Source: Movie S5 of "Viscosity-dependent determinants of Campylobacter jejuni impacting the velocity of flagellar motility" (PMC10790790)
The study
C. jejuni has a single flagellum at each pole and lives in intestinal mucus, where viscosity varies. The authors track individual cells of wild-type strain 81-176 and of mutants in media of different viscosity, and test what two proteins, VidA and VidB, do in swimming.

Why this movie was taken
It shows the double deletion mutant, lacking both vidA and vidB, at low viscosity: plain Mueller-Hinton broth (1 cP, no methylcellulose). Companion movies show wild type, the vidA single mutant, and this same double mutant at 40 cP. By the general methods, cells were grown as standing cultures for 24 h at 37 °C in microaerobic conditions, diluted in medium of the same viscosity, and placed on a slide under a cover slip. Dark-field microscopy, 100x objective; there is no fluorescent marker, and cells appear bright on a dark background. Single panel. No clock or scale bar is visible in the frames supplied; frame interval and pixel size are not given. About 243 of the 364 frames are distinct, so some repeat.

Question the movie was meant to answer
How do individual cells lacking both proteins move, if at all, in low-viscosity broth, and how much do cells differ from one another?

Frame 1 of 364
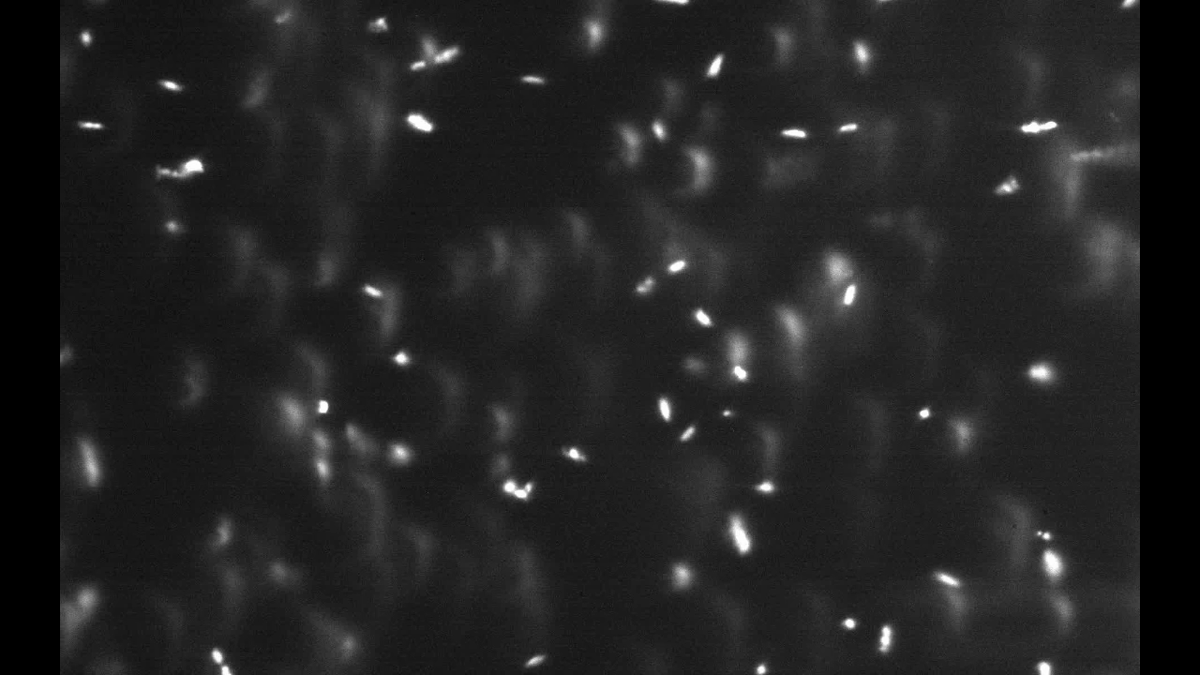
Each Campylobacter jejuni cell is a small helical rod driven by one rotary motor and flagellum at each pole. In earlier work on this species (PMC7332011), the trailing filament pushes while the leading one wraps around the body, and exchanging these roles reverses the cell; nearly all cells wrap in viscous medium, but only about half do in plain broth, where wrapped and unwrapped cells swim equally fast. The motors draw on the ion gradient across the membrane, and thrust depends on torque, filament behaviour, body helicity and medium drag. Here the cells lack both VidA and VidB and sit in thin broth, so the test is whether they can still propel themselves at low load, and how uniformly.

The population is scattered through the depth of the fluid: sharp rods lie near the focal plane at many orientations, while hazy, often crescent-shaped profiles are cells above or below it, so those curves do not report body shape. Compact bright spots may be rods seen end-on or rounded cells. Some touching, bent pairs could be unseparated daughters or cells stuck together. Flagella are not resolved, so the frame cannot show whether filaments are present, wrapped or turning.

Motility is also undetermined from one still. Later frames must separate directed runs from Brownian jiggling, shared drift, and cells attached to the glass.

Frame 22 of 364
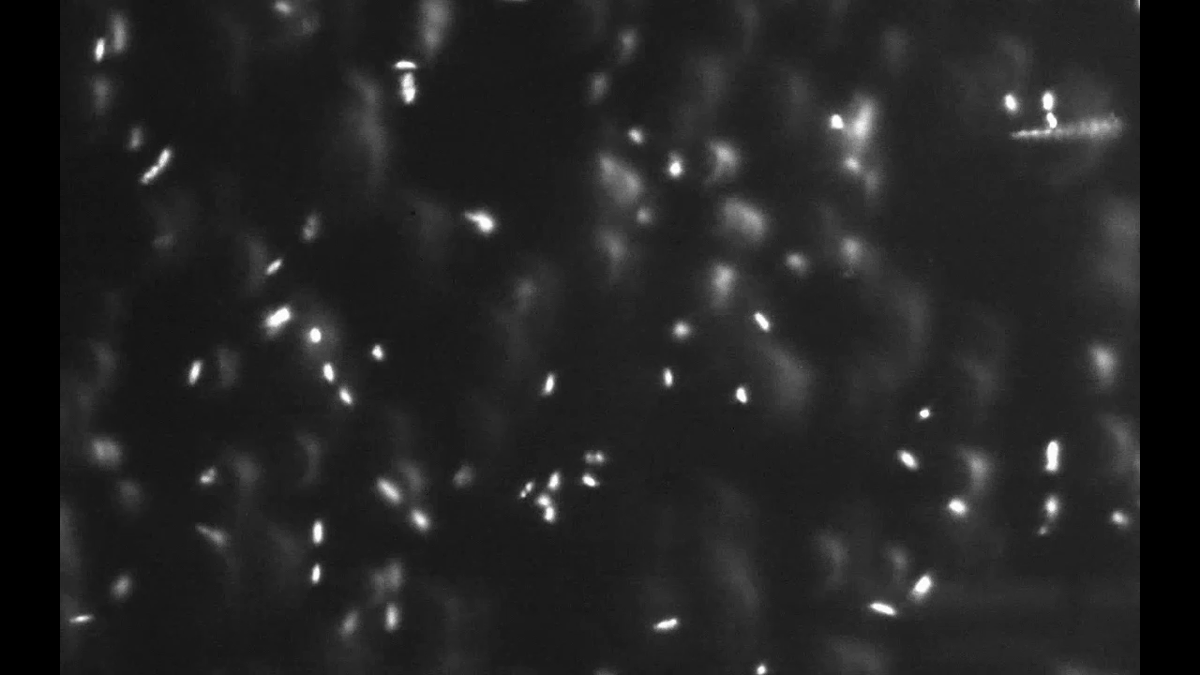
Many of the double-mutant cells are swimming, so losing both VidA and VidB does not abolish propulsion in thin broth. Left of centre, one rod runs down and to the right along its own long axis for about six body lengths, while another crosses up and to the right for about nine. A neighbour heads left along a curving path, and a further cell travels down-left. Fluid flow or stage drift would carry close neighbours the same way, and Brownian motion would not hold these headings, so their flagellar motors must be generating thrust. I see no clear reversal in these tracks. The curvature could reflect rotational diffusion, uneven thrust or the nearby glass.

Behaviour differs between cells. A two-part body at upper right swings clockwise through about 90 degrees around one end without travelling, so it is probably held to the glass there. Two compact spots stay in place while others swim past, suggesting attached or inactive cells. Other cells blur or sharpen, consistent with movement in depth. Whether the mutants swim more slowly or reverse differently from wild type cannot be judged here.

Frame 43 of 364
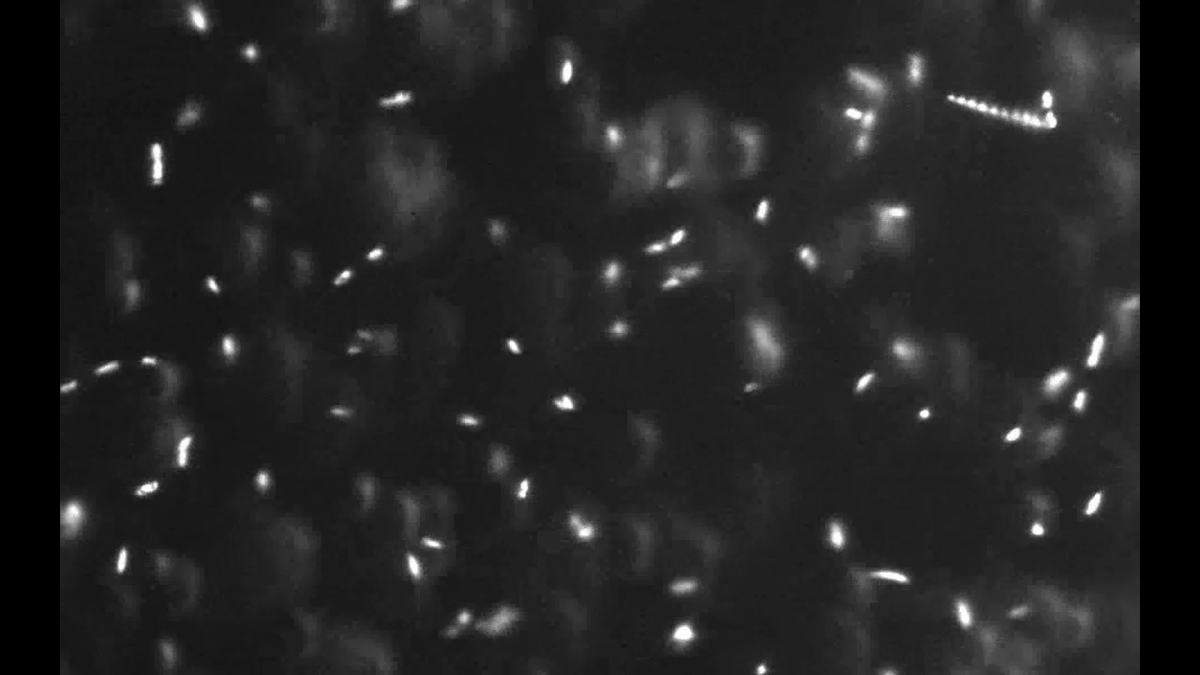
One mutant cell is much longer than the rest, about five ordinary body lengths, and advances slowly along its axis. Its evenly spaced bright points probably mark successive turns of the helical body, so it is likely a cell that grew without dividing, although a chain of daughters is possible. It moves left by over half its own length, passing in front of or behind the two-part body that pivoted earlier and now stands upright at the same place. Polar motors are probably pushing a body with high drag, but slow flow may contribute, because a compact cell nearer the centre creeps left by a similar distance.

Short cells still differ widely. One swims toward the top of the field along a shallow arc for about eight body lengths, nearly three times the long cell's distance. Another, beside a hazy cell, turns through several orientations with almost no net travel. Tethering, unsteady or opposed thrust, or Brownian rotation could explain this; without resolved flagella, I cannot attribute it to missing VidA and VidB.

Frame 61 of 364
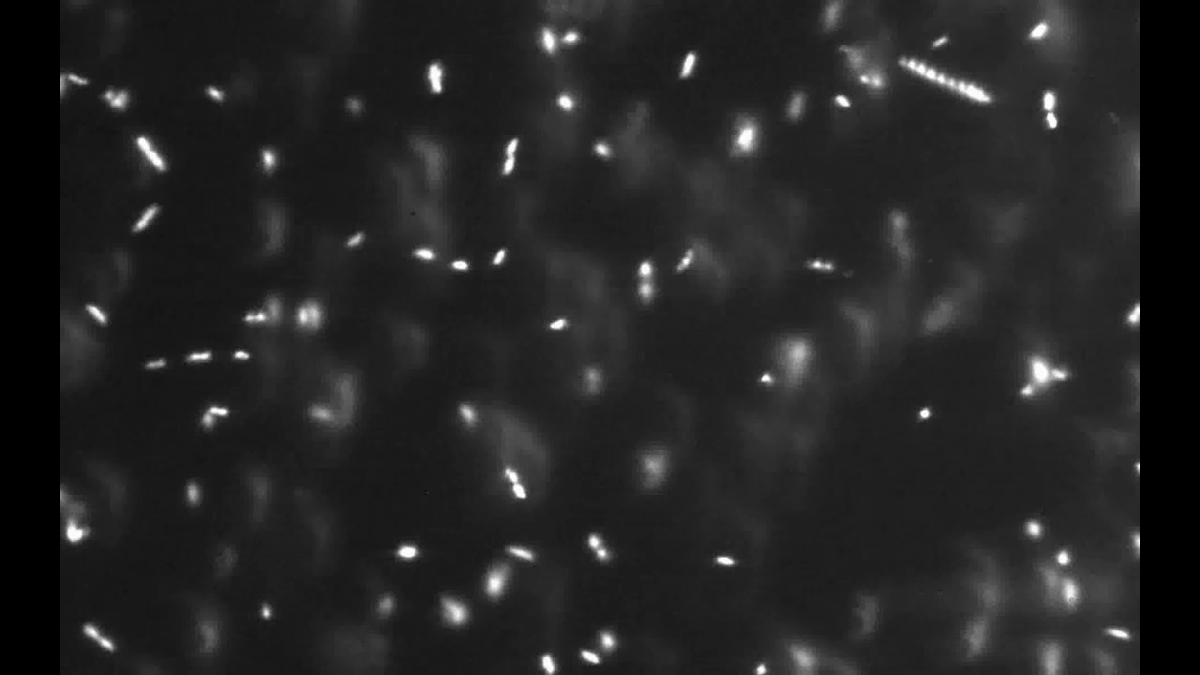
The mutants' motors are driving independent trajectories, which weakens my suggestion that flow carries the long cell. It keeps gliding up-left, about half its length, while a row of three rods travels right by roughly its own length and a nearby rod only rotates in place. The row holds its spacing throughout, so it is probably an incompletely separated chain or one long helical cell visible only in part. A pair further in behaves similarly, swinging its axis as it advances.

Short cells also steer differently. One runs steadily toward the top for about five body lengths; another, right of centre, circles clockwise around a loop about two body lengths across, its body turning with the path, and nearly returns to its start. Counter-rotation of body and flagella close to glass could produce this, as in other swimming bacteria, though uneven thrust is possible. Several cells meet near the centre and then disperse, so the encounter did not leave a lasting clump. Flagellar wrapping remains unseen.

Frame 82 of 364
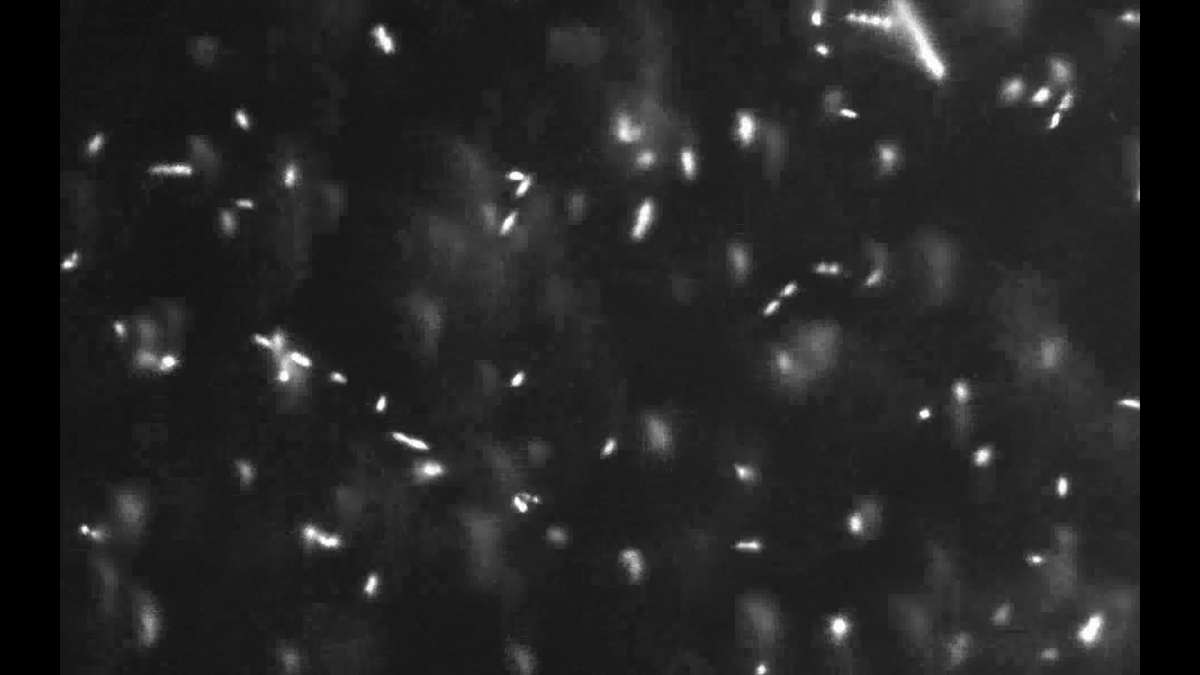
The row of three mutant rods is still propelled, and it now turns like a linked, flexible unit. It travels about one row-length further right, keeping its spacing. The front rod swings downward first and the rear ones follow along nearly the same path, so the row bends and then straightens. This favours an incompletely separated chain over one rigid helical cell, although a curved body rotating in depth could look similar. Other cells cross the row as it begins to turn; contact may have deflected it, but it was not halted or trapped.

The long cell also keeps advancing at its leading end while its axis becomes steeper. That end blurs and its regular bright turns fade, so the cell is probably tilting out of the focal plane rather than losing its helical shape.

Short cells continue to disperse in different directions, and the three-part cluster at far right breaks up. A compact cell nearby does not move, consistent with attachment. Neither the row nor the long cell visibly reverses.

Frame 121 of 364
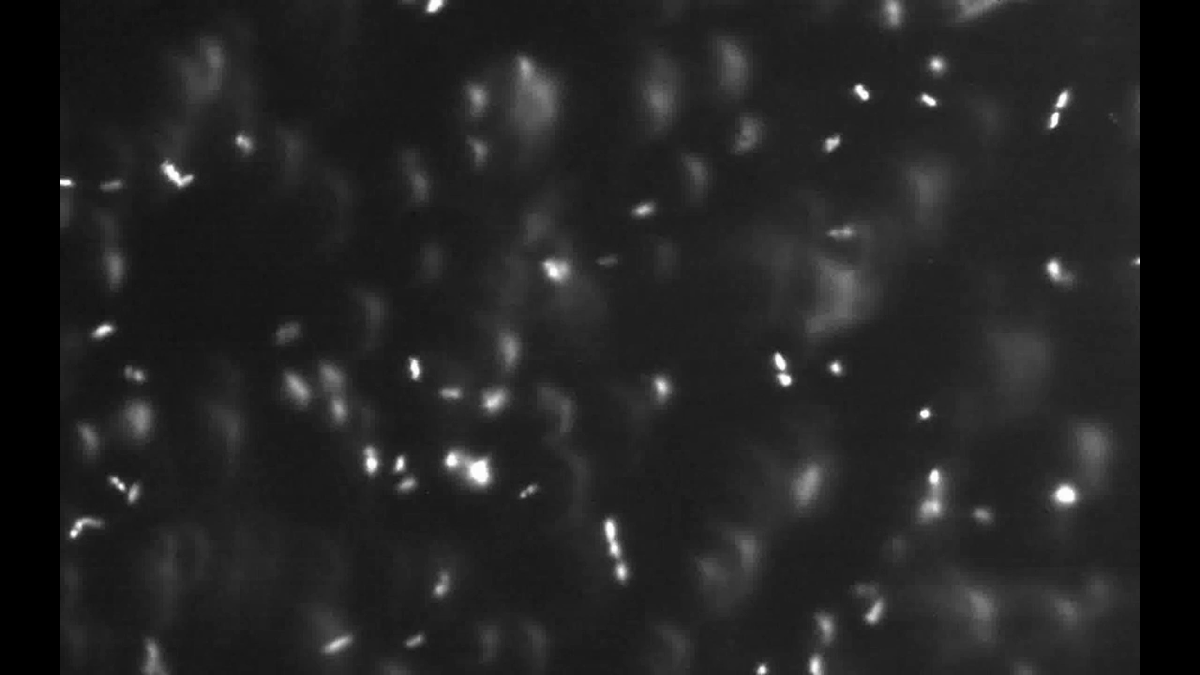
Linked mutant cells are still producing coordinated thrust. Left of centre, the row of three travels right by about two row-lengths with its spacing nearly unchanged. Its axis levels out and then begins to turn toward the top, opposite to its earlier bend, and the front rod fades, probably by tilting out of focus. The fixed spacing supports an incompletely separated chain. Right of centre, a linked pair sweeps a wide counterclockwise half-circle, from down-left through rightward to up-right, with its two rods following one path. A tightly joined three-part body enters from the lower edge and moves up along its axis by about two of its lengths, a different heading that rules out common flow.

Two short cells circle without getting anywhere: near the upper right one completes nearly two counterclockwise loops about one and a half body lengths across, and just below it another circles clockwise at least one and a half times. Both are sharp, so they lie at nearly the same depth, and one glass surface would not be expected to impose opposite senses. Unequal thrust from the two poles or an off-centre tether is a likely alternative.

The upright pair at far right and a compact spot stay put, so both are probably attached. The long cell appears to be leaving across the upper edge.

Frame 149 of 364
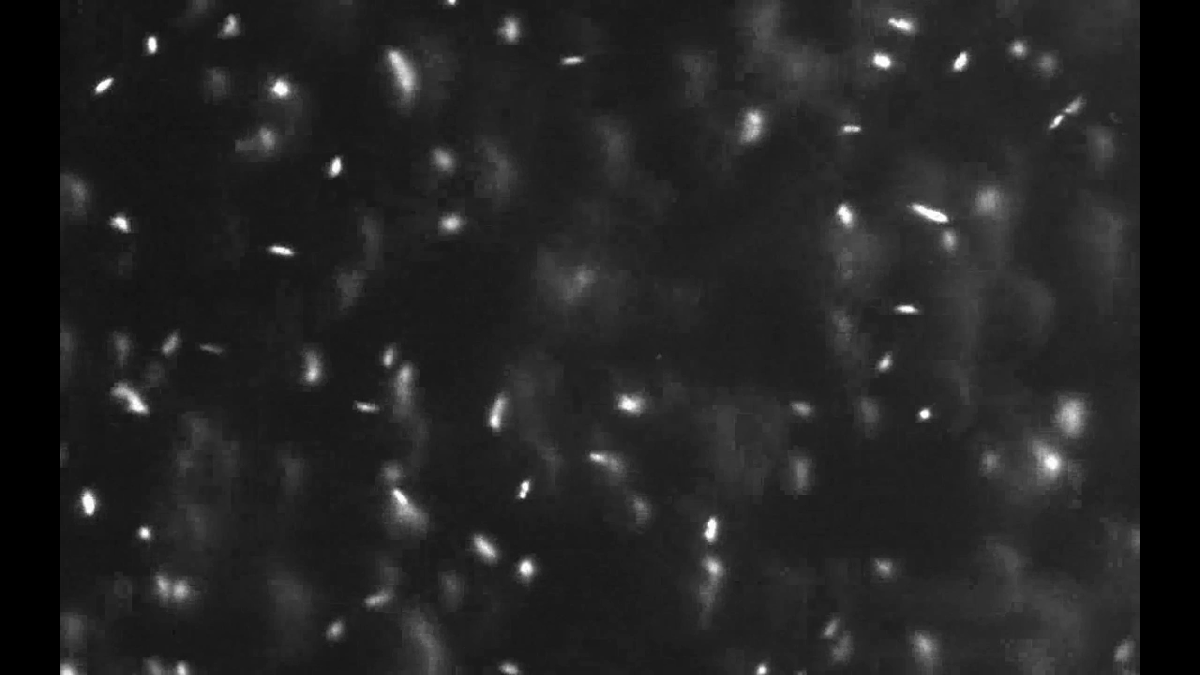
The mutant motors still propel linked cells, but translation and turning now separate clearly between individuals. The three-part body near the centre drives steadily up and leftward along its axis for about one and a half of its lengths, its heading swinging slightly left as it goes. Only a short rod with haze beside it then remains there, so the body probably tilted partly out of focus; a stop or breakage cannot be excluded. The two circling short cells right of centre keep going, the upper one counterclockwise and the lower one clockwise, each for at least one more loop within about two body lengths, so their motors run steadily with almost no net travel.

Beside the three-part body, a small two-part cell barely moves but slowly rotates to a steeper axis. The pair at far right also keeps its place yet pivots clockwise by about 20 degrees around its lower end, so it is held at a point, not along its length. Such slow, opposite rotations argue against shared flow, though weak motor torque and Brownian turning remain alternatives.

Left of centre, short cells repeatedly crowd and scatter, with no lasting aggregate. A compact spot at right remains fixed, consistent with attachment.

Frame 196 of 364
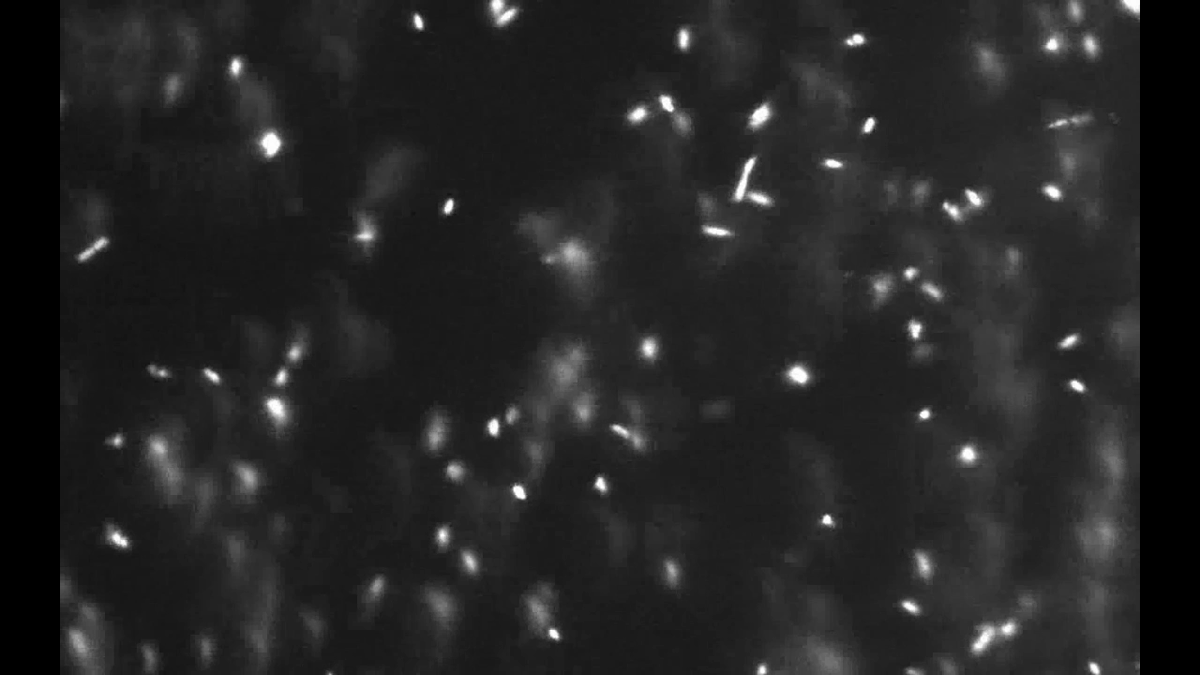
The motile mutants keep redistributing through the broth: nearly all the short cells have left their earlier positions, and a dense group near the centre forms and loosens again without leaving a clump, so these encounters look like crossing paths rather than adhesion. One short rod left of centre holds a leftward course for about fourteen body lengths, while the counterclockwise circler at upper right completes about three more loops in place and the clockwise one below it continues more slowly before blurring. Long straight runs and tight circling therefore coexist among cells of the same size.

The attached body at far right gives the clearest contrast. Its outer end swings slowly clockwise by about 30 degrees while the end nearer the centre stays put, so it is held at that end. A strongly driven tethered cell should circle repeatedly; this gradual swing suggests weak or opposed torque, drag from passing swimmers or Brownian turning. Its outer half dims into several bright points, probably as it tilts out of focus, which fits a helical cell or chain.

An end-to-end body advances up and rightward by about two lengths, ending beside a short rod; linkage between them is uncertain. The compact spot remains fixed.

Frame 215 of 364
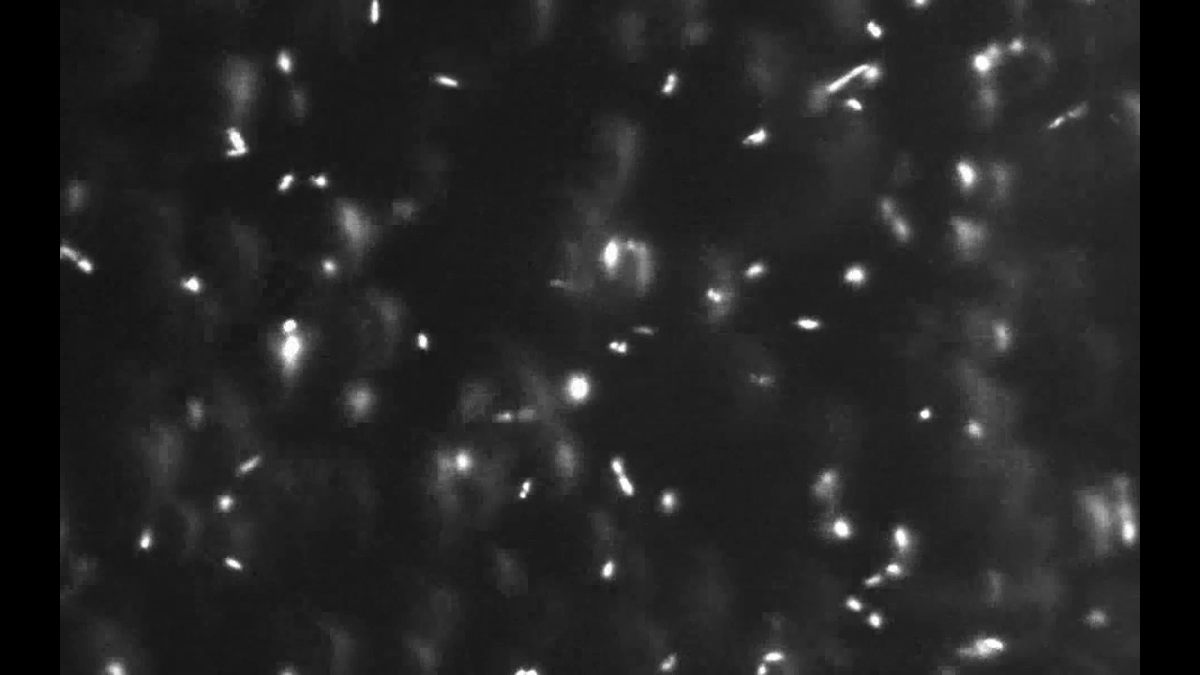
The elongated mutants can keep pace with short ones. The two-length body right of centre advances up and rightward along its axis for about three of its own lengths, its heading becoming shallower. It stays intact while the short rod that touched it leaves in another direction, so those two were not linked. Left of centre, a single short cell follows a gentle downward arc over a similar absolute distance. Extra length therefore need not cost much speed in thin broth, probably because drag on a slender body moving end-on rises only modestly with length.

Other cells turn without travelling. The attached body at far right swings back counterclockwise by about 15 degrees around its inner end, so the one-way swing I described was only part of a back-and-forth motion, which favours Brownian pivoting or drag over steady motor torque. At the far left, a rod rotates clockwise by roughly 60 degrees with little displacement. A short cell below centre keeps its place but changes orientation, consistent with a point attachment.

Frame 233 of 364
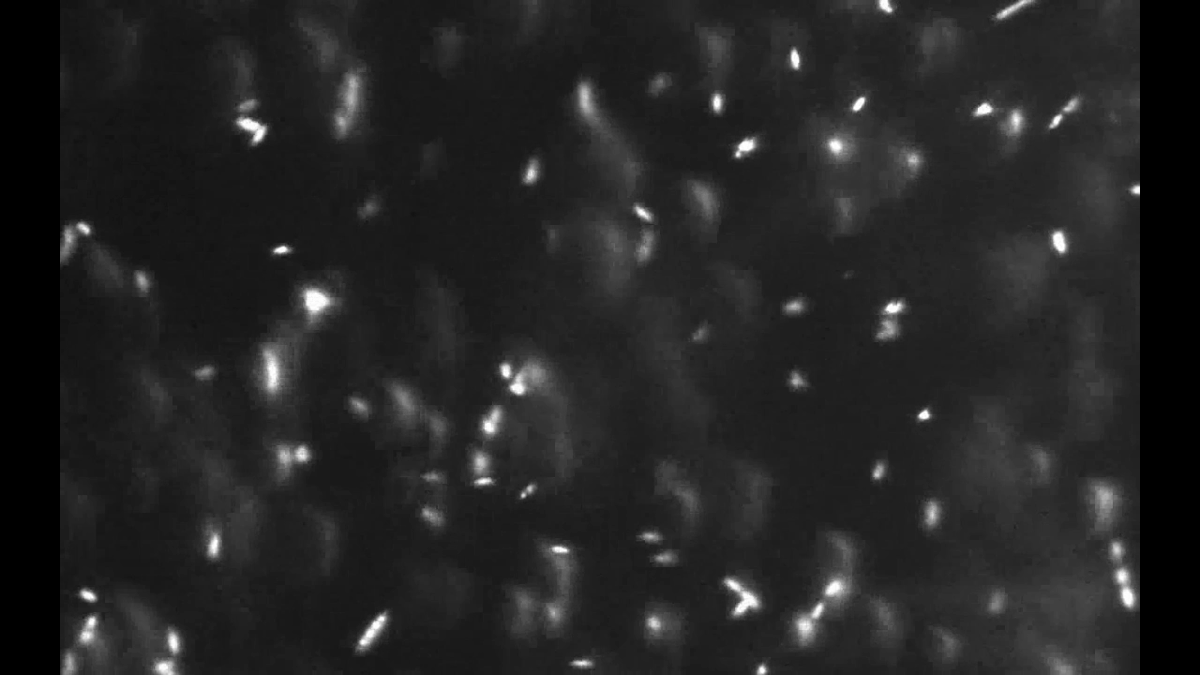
The elongated mutants sustain thrust without pausing. The two-length body near the upper edge moves up and rightward at a nearly constant pace, covering about three more of its lengths before reaching the edge. The linked pair below centre covers a similar distance down and to the right, ending in a forked outline, probably where it meets another rod. A short cell left of centre climbs at only about half that pace, supporting my view that extra length need not slow swimming here.

At upper left, a bent two-part body makes roughly one counterclockwise loop, about its own length across, and stays local. This is opposite to the earlier circling cell: its bend, a different nearby surface or an off-centre tether could be responsible, so motor activity need not produce net travel.

The attached body at far right pivots about 20 degrees further counterclockwise around its inner end, and the compact spot stays fixed. I see no clear reversals, and flagellar wrapping remains unresolved.

